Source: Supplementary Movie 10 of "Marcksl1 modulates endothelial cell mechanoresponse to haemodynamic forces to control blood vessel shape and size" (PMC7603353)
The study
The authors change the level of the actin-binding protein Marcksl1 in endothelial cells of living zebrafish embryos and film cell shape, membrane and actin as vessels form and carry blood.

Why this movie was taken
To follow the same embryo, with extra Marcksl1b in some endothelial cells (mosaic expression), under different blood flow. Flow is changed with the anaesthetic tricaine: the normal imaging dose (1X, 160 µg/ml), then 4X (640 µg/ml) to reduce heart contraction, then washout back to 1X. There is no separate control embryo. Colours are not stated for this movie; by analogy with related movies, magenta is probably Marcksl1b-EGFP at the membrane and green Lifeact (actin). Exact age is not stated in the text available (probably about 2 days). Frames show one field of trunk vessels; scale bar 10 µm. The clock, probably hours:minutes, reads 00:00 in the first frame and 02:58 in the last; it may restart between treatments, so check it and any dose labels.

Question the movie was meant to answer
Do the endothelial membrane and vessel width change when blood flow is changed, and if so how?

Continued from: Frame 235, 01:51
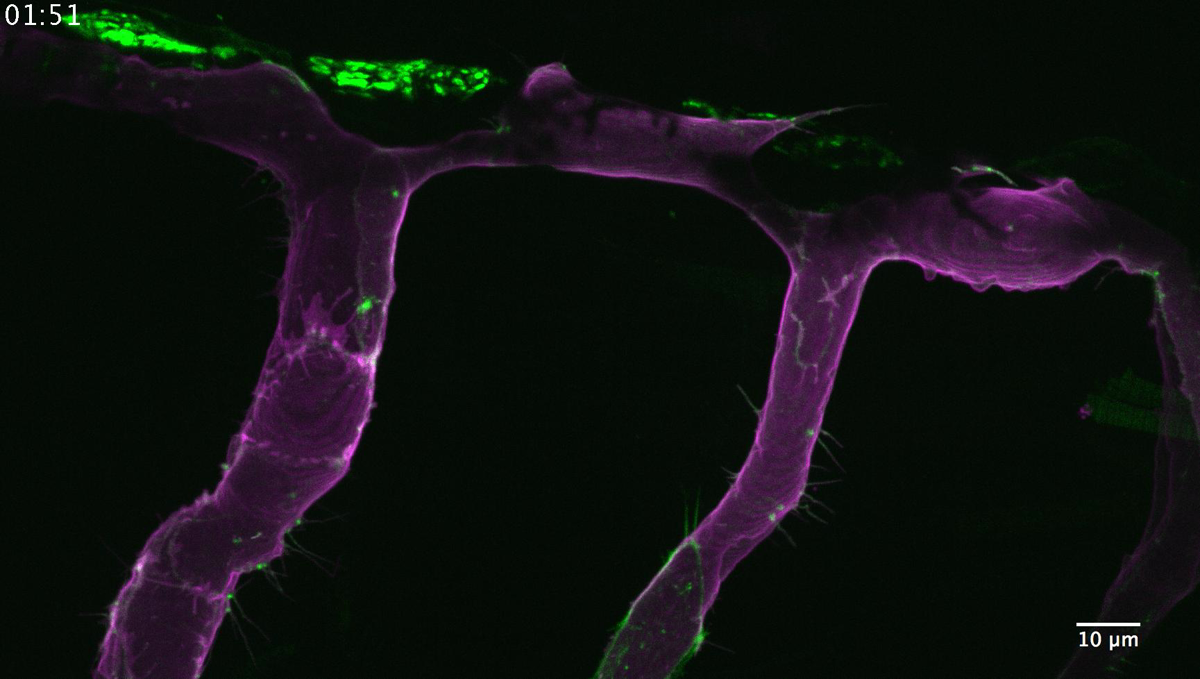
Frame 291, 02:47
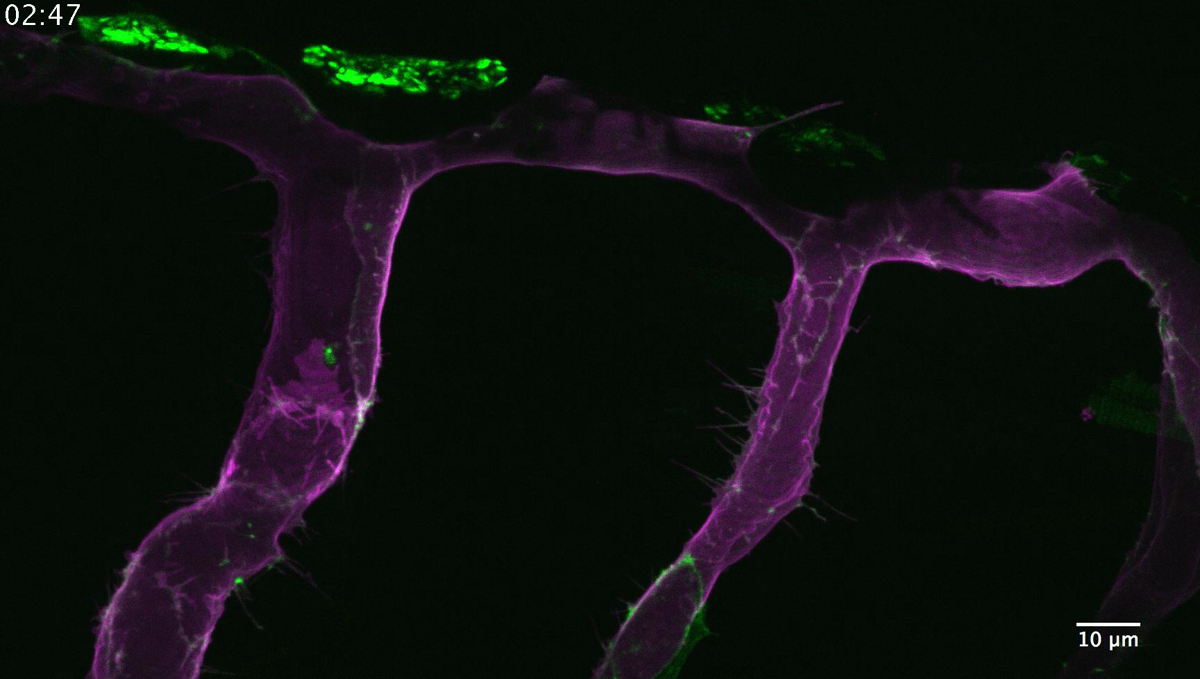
The endothelial wall of the left intersegmental vessel keeps rearranging while blebbing stays low. The ragged Marcksl1b-rich edge moves about 8-9 µm further from the dorsal vessel in a fairly steady way. The transverse border below also shifts the same way, by about 5-6 µm, so the cell between them seems to be moving along the tube and shortening, not just withdrawing one edge. Long branched fingers at 02:10 give way to a lobed sheet above membrane-rich spikes, probably where two cells overlap and remodel their contact. A long Lifeact-lined border beside it stays, so continuity is apparently kept.

Only a few small blebs appear, around 02:10-02:24, and are soon gone. The dorsal dome flattens late and the bumps below the vessel smooth out. Under continued 4X tricaine, large blebs stay absent.

The left vessel changes width little, but from about 02:26 the right vessel begins to widen in its middle stretch, from about 9 to 11 µm, without any sign in the movie that flow has returned. Cell spreading is one candidate. Filopodia become denser on the right vessel, and its Lifeact borders form a changing network, so actin remodelling remains active without large blebs.

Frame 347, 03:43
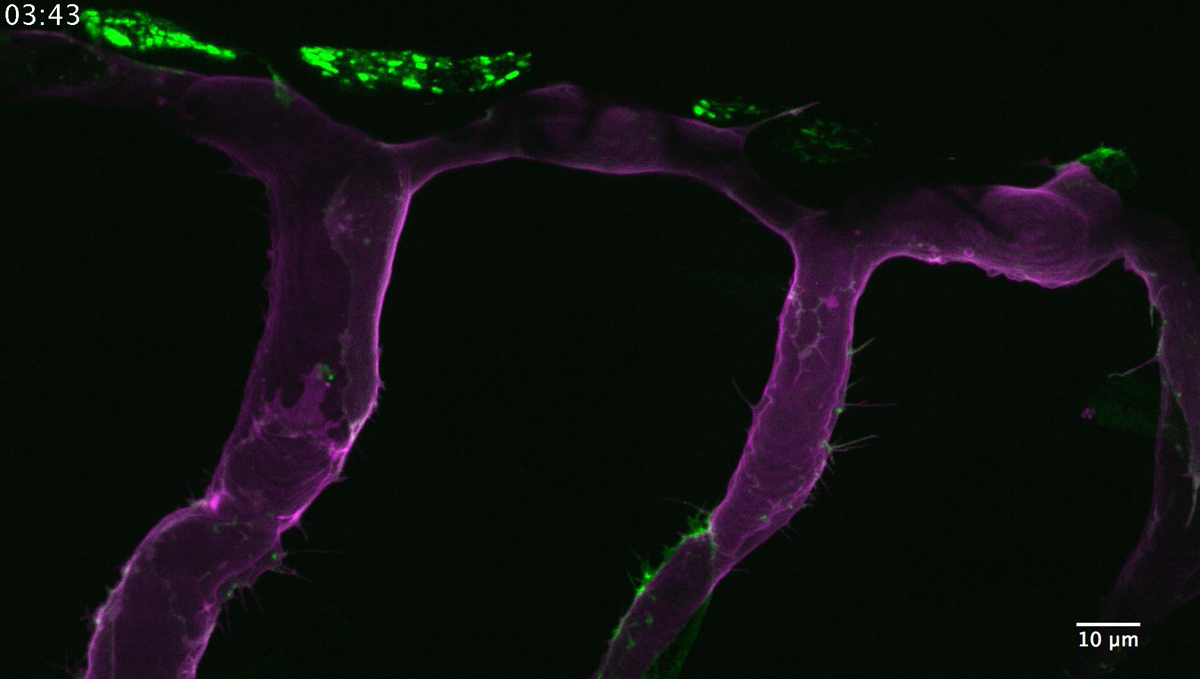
The endothelial cells stay in the quiet state, still putting out single small blebs and repairing them within minutes. One on the left vessel at 03:15 is gone by 03:18. Another under the dorsal vessel rises by 03:22, carries a full Lifeact rim at 03:29 and is gone by 03:32, the usual sequence of cortical repair. Under 4X tricaine, low pressure may keep membrane detachments too small to grow into lobed chains, although lower contractility could do the same.

The mid-part of the right vessel widens further, from about 10-11 to 12 µm, despite sparse blebbing, so width and blebs again do not change together. Its Lifeact border network shrinks to a short segment, and the dense filopodia on one side thin out while several remain opposite, probably as cells settle into new contacts.

In the left vessel, the Marcksl1b-rich sheet moves only another 3-4 µm from the dorsal vessel. Its long spikes give way to a smoother border, so the rearrangement appears to be slowing. The long border beside it loses Lifeact, and a scalloped lobe spreads near its top, so this contact is also remodelling.

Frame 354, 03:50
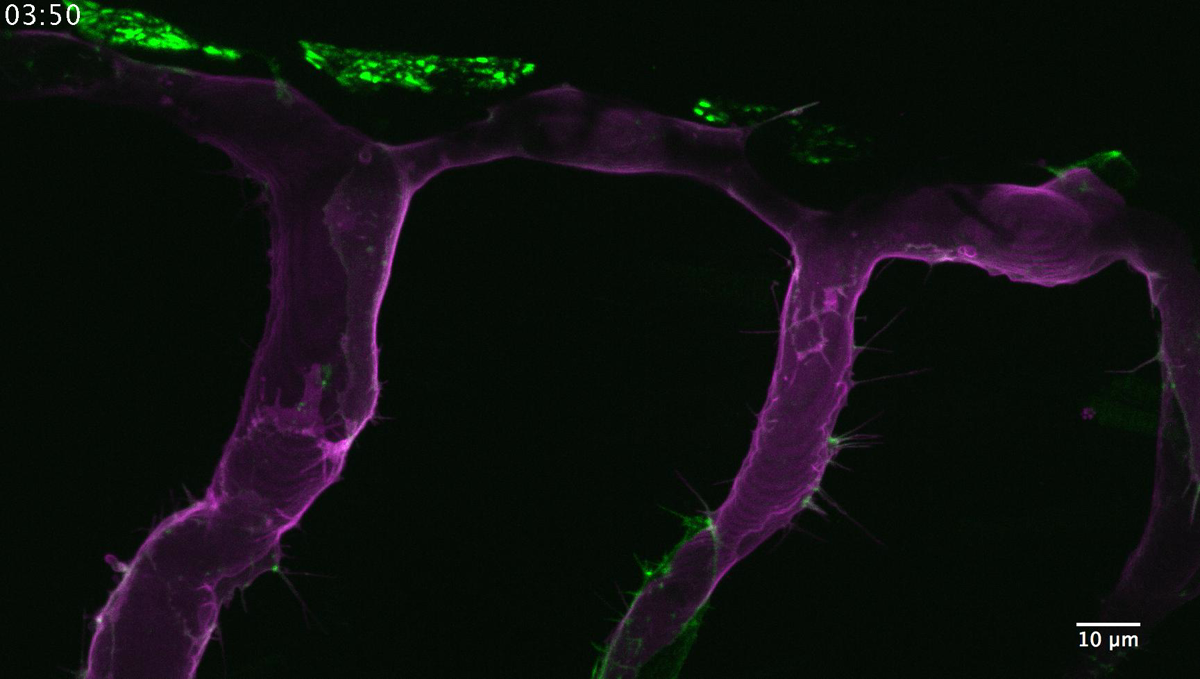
The endothelial cells remain in the quiet state under 4X tricaine, with no large blebs, while filopodial actin growth picks up. Along both sides of the right vessel, filopodia become longer and more numerous from about 03:47, reversing the thinning just noted and supporting the view that protrusion and blebbing are controlled separately.

Two small membrane events appear. A bleb rises on the outer wall of the lower left vessel by about 03:47 and is still there at 03:50. A small Lifeact-rimmed ring appears at the left junction at 03:48 and turns more membrane-rich by 03:50; this could be a bleb seen face-on or an internalised vesicle. Single blebs like these have recurred throughout the quiet state, so they do not by themselves mean that pressure is returning.

In the left vessel, the Marcksl1b-rich sheet loses its side lobes and narrows to a single finger, so contact remodelling continues. A Lifeact mesh sharpens again in the upper right vessel, probably at a cell border. Neither vessel changes width.

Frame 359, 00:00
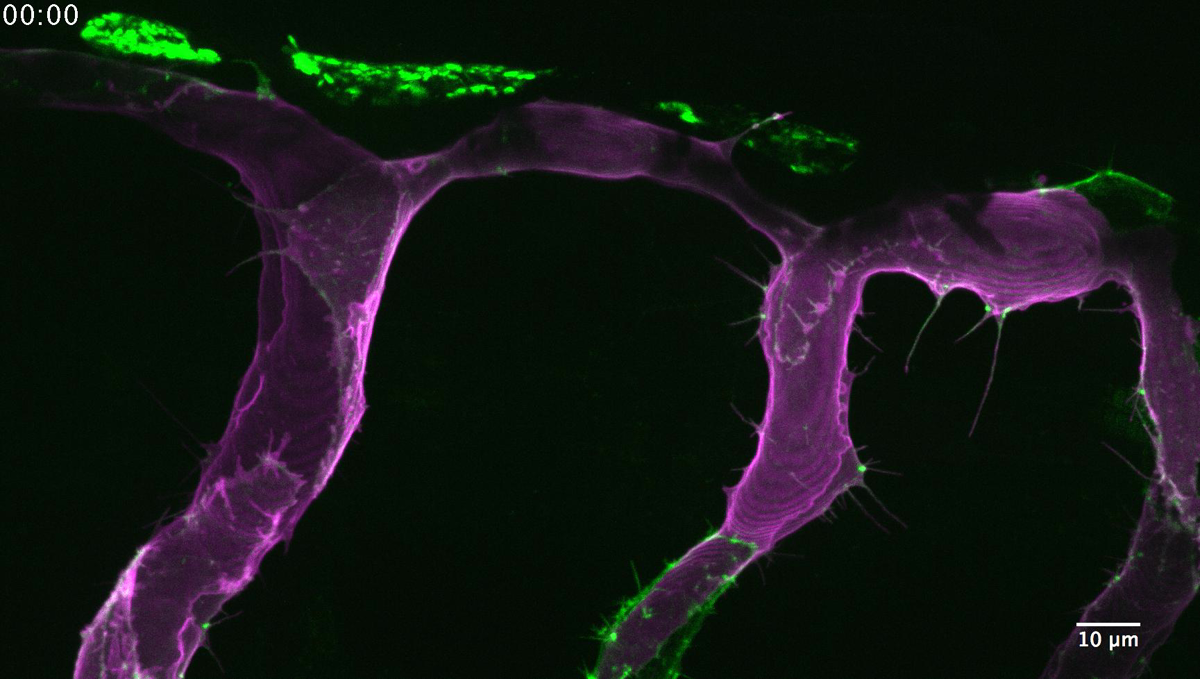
The embryo is now back in 1X tricaine: a card reads 'washout, 1X tricaine, 1 hour later' and the clock restarts, so the heart has probably had about an hour to recover, although flow is not visible. The endothelial cells begin this run without large blebs, and the bleb on the lower left vessel is gone. If flow has recovered, pressure alone has not restarted large blebs.

Actin protrusion has returned to the dorsal vessel, whose smooth underside now bears filopodia up to about 20 µm long, with Lifeact-rich bases. The run is recorded more brightly, but filopodia this long would not have been missed. The earlier local loss was therefore reversible, though a cause in flow is unproven.

The right vessel is slightly wider, by about 1-2 µm, most clearly near the junction and at its lower bend, and its wall bulges outward near the junction. Returning pressure could stretch it, but cell spreading could too, and the left vessel keeps its width. There, the Marcksl1b-rich edge lies further from the dorsal vessel and a Lifeact-lined border now crosses the top, so cells probably kept rearranging during the gap.

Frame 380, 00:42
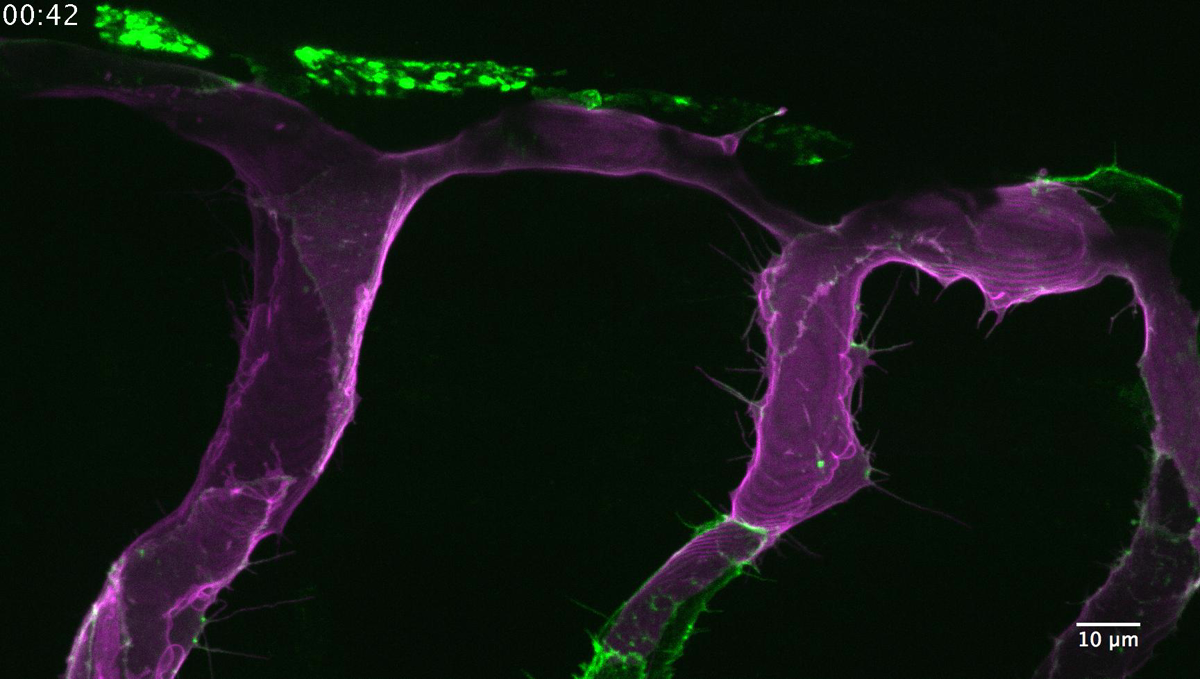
The right intersegmental vessel is dilating steadily, by about 1-2 µm along its Marcksl1b-rich stretch by 00:42, while the left keeps its width. In washout, returning pressure could be stretching its wall, though cell spreading could do the same. Its inner-side wall becomes more scalloped as it widens, and many filopodia persist on it.

The endothelial cells have restarted blebbing only weakly, and they still repair quickly. Beneath the right-hand dorsal vessel, a bleb appears by 00:08 and becomes a close pair by 00:14, one with a strong Lifeact rim. One remains at 00:20, and both are gone by 00:28. Similar brief blebs arose in the quiet state, and no lobed chain grows. Filopodia here are retracting: the longest is gone by 00:28, and after another at 00:36 only short spikes remain by 00:42. In the upper left vessel, the Lifeact border straightens, probably as that contact settles.

A Lifeact-positive cell without clear Marcksl1b signal crosses the tissue at about 5 µm/min between 00:08 and 00:14, changes shape, turns back toward the dorsal vessel and is last seen at 00:24. It is probably a migrating leukocyte, and a brief bystander, since no lasting vessel response follows it.

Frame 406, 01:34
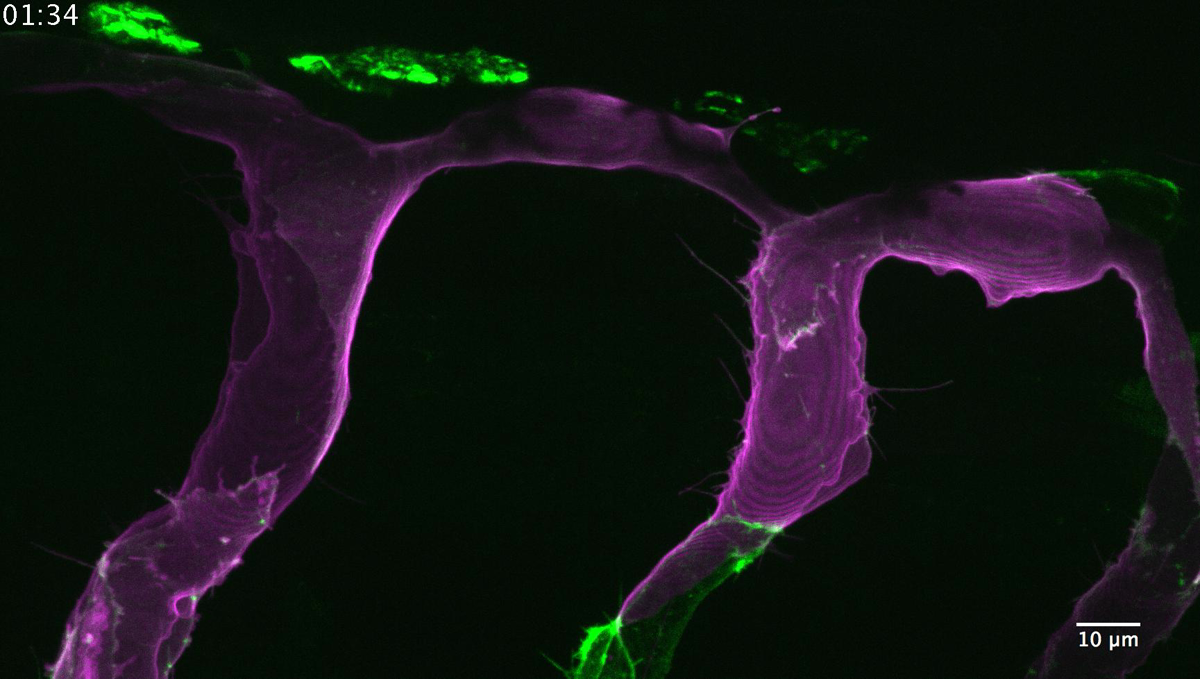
The right intersegmental vessel keeps dilating, from about 15 to 18 µm, most of it between 00:42 and about 01:15, and then levels off, while the left keeps its width. In washout, recovering pressure may be stretching the wall, with excess Marcksl1b making it more yielding; cell spreading could do the same, and the left vessel shows the response is not uniform.

Filopodia withdraw only after most of the widening: after 01:16 most on the right vessel retract, those under the neighbouring dorsal vessel disappear after regrowing between 00:50 and 01:16, and the folded membrane along the left vessel's wall becomes smooth. Large blebs do not return. One small bleb on the left vessel's wall, seen at 01:08 and 01:16, is gone by 01:26, so dilation and blebbing remain uncoupled. At 00:50-00:54 an elongated Lifeact-positive cell passes along the dorsal vessel, probably another migrating leukocyte.

Cell borders still remodel: in the upper right vessel, the long Lifeact border shortens into a bright jagged patch, and lower down the Marcksl1b-rich wall tapers to a point where Lifeact-rich cables of a neighbouring, Marcksl1b-poor cell converge, possibly under tension.

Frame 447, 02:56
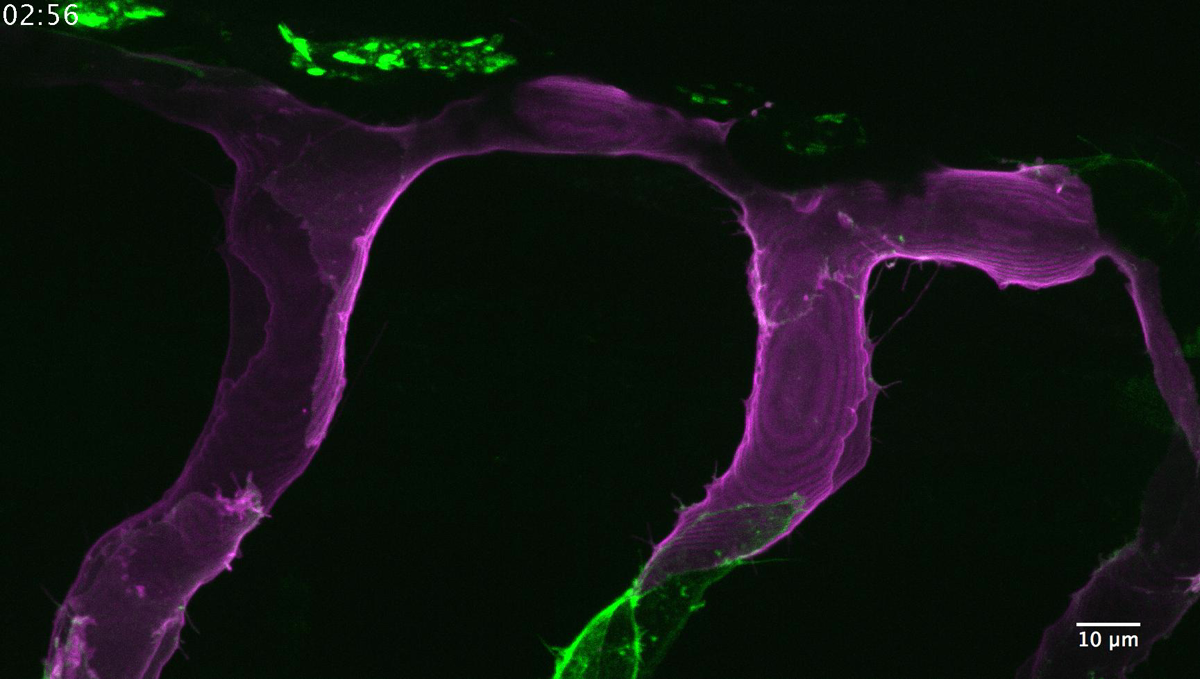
The right intersegmental vessel holds its dilation at about 18 µm instead of recoiling as it did in the first run, and the left vessel also keeps its width. In washout, a new balance between pressure and wall tension is plausible, although cell rearrangement could maintain the shape too. Large blebs still have not returned. Only tiny bumps come and go on the left vessel, whose wall pleats again from about 02:02, so the smoothing I noted was temporary.

Low on the right vessel, the abrupt step down to a thin neck evens out, as the stretch just below it widens from about 11 to 14 µm, much of it by 02:02. The Lifeact border of the Marcksl1b-poor neighbour advances about 5 µm up the tube, while its Lifeact-rich cables still converge on the tapered point below, so that cell probably spreads without releasing its grip there. Higher up, the Lifeact patch opens into a ragged network by 01:48, then settles into a thin, stepped border.

Filopodia thin out on one side of the right vessel but grow again beneath the neighbouring dorsal vessel. A Lifeact-bright body seen over the dorsal vessel at 02:42, and again at nearly the same place at 02:50, may be a blood cell or leukocyte pausing there.

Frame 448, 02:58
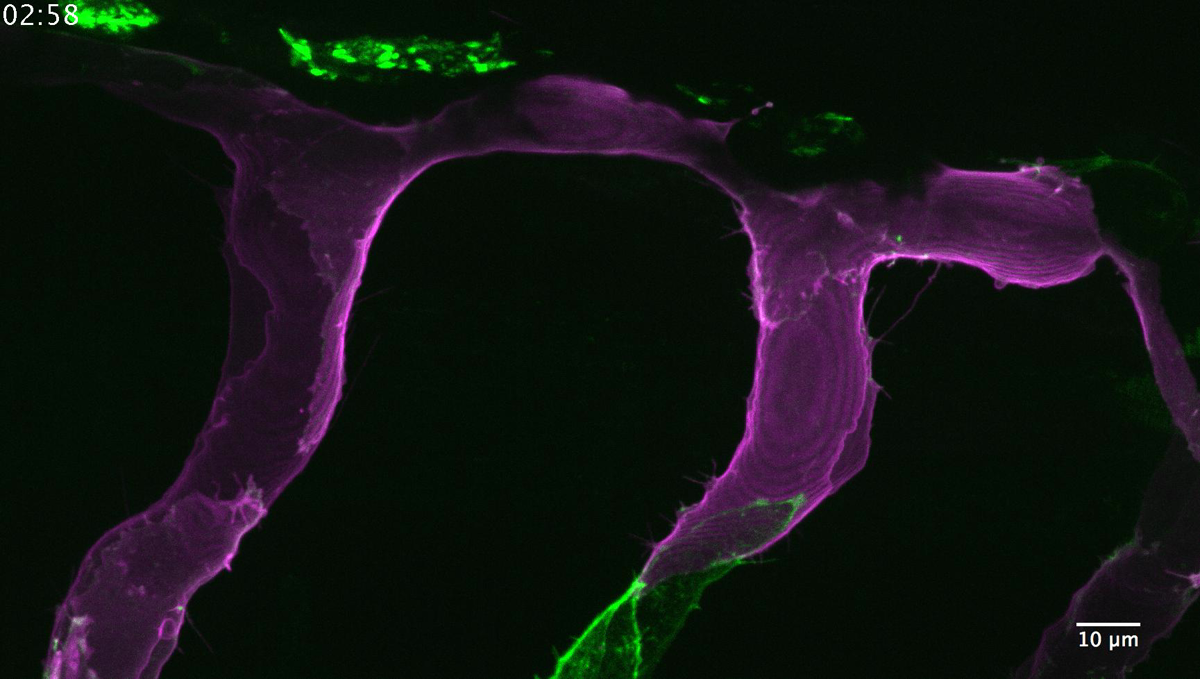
The endothelial wall holds its new shape to the end: over these two minutes both intersegmental vessels keep their width, the right one still about 18 µm, and no large bleb forms. Only fine edges move. A rounded lobe on the membrane fold along the right vessel flattens, the Lifeact-lined border above it bends into a more curved contour, and short filopodia shift while the long one beneath the dorsal vessel persists. A tiny round bump low on the left vessel and another under the dorsal vessel may be small blebs, too brief to signal renewed blebbing.

Across the doses, large blebs were lost under 4X tricaine, as expected if pressure drives them, but they did not return by about four hours after washout, counting the card's hour, so incomplete heart recovery, lasting drug effects or vessel maturation remain possible. Dilation during washout fits pressure stretching a yielding wall, but it occurs only in one vessel and without a control embryo.

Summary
Endothelial cells hold blood pressure with a thin actin cortex beneath their membrane. Marcksl1b binds membrane and actin, so an excess may weaken that support. Cards between the three clock runs read '4X tricaine, 15 minutes later' and 'washout, 1X tricaine, 1 hour later'; the first run is presumably 1X.

In run one (1X, 00:00-01:59), membrane blebbed outward. Lifeact then coated many blebs before they shrank, consistent with cortical repair, while new lobes formed on others. The upper right intersegmental vessel widened from about 10 to 13 µm, then narrowed to 8-9 µm from about 01:10, while the left widened steadily, from about 14 to 17-18 µm.

In run two (4X, 00:00-03:50), large blebs persisted until about 00:38, then were retracted and not replaced. The left vessel narrowed by 1-2 µm at that time but had regained it by about 01:51. Its Marcksl1b-rich cell edge moved away from the dorsal vessel. The right vessel's narrow middle stretch widened gradually from 6-7 to about 12 µm or more.

In run three (washout, 00:00-02:58), the right vessel dilated to about 18 µm, mostly by 01:15, and stayed wide, without renewed large blebs. Filopodia came and went throughout.

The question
The movie answers this partly. Doses are shown but flow is not. Large blebs, frequent at 1X and early in 4X, were absent from about 00:42 of the 4X run, nearly an hour after the dose, as expected if lower pressure suppresses blebbing. In another movie of this study such blebs fill with the plasma tracer, which also fits a role for pressure. They do not return by 02:58 of washout, so recovery is not shown.

Width fits less well. The left vessel narrows slightly as blebs vanish under 4X, but regains its width at the same dose, and does not respond to washout. The right vessel widens in washout, but it had already changed width both ways at 1X and widened at 4X. In the study's Movie 2, a control vessel keeps a nearly even width over three hours while one with excess Marcksl1b fluctuates and blebs, so some change is expected without any change of dose. Drug effects, slow heart recovery, cell rearrangement and maturation remain possible.

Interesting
1. In run three at 00:00, the right vessel is wide along its Marcksl1b-rich wall and abruptly narrower where a Marcksl1b-poor, Lifeact-rich neighbour begins; the step later softens. Marcksl1b level may set wall compliance cell by cell. Moderately sure of the pattern, unsure of cause. Test: correlate Marcksl1b level with local diameter across mosaics, with measured flow and a control membrane marker.

2. The left vessel's Marcksl1b-rich edge travels along the tube, away from the dorsal vessel, under 4X tricaine, so vessels may reshape through cell movement even in low flow. In other work endothelial cells of venous intersegmental vessels migrate against the flow (PMC6294260); whether this vessel is venous is not shown. Sure of the movement; its link to flow is a guess. Test: label junctions and nuclei, and track cells at constant and altered flow.

3. Filopodia persist without large blebs and regrow locally, so protrusion and blebbing are probably controlled separately. Fairly sure of the uncoupling, less of the mechanism. Test: block Arp2/3, formins or myosin II separately, and score both structures while recording heartbeat.

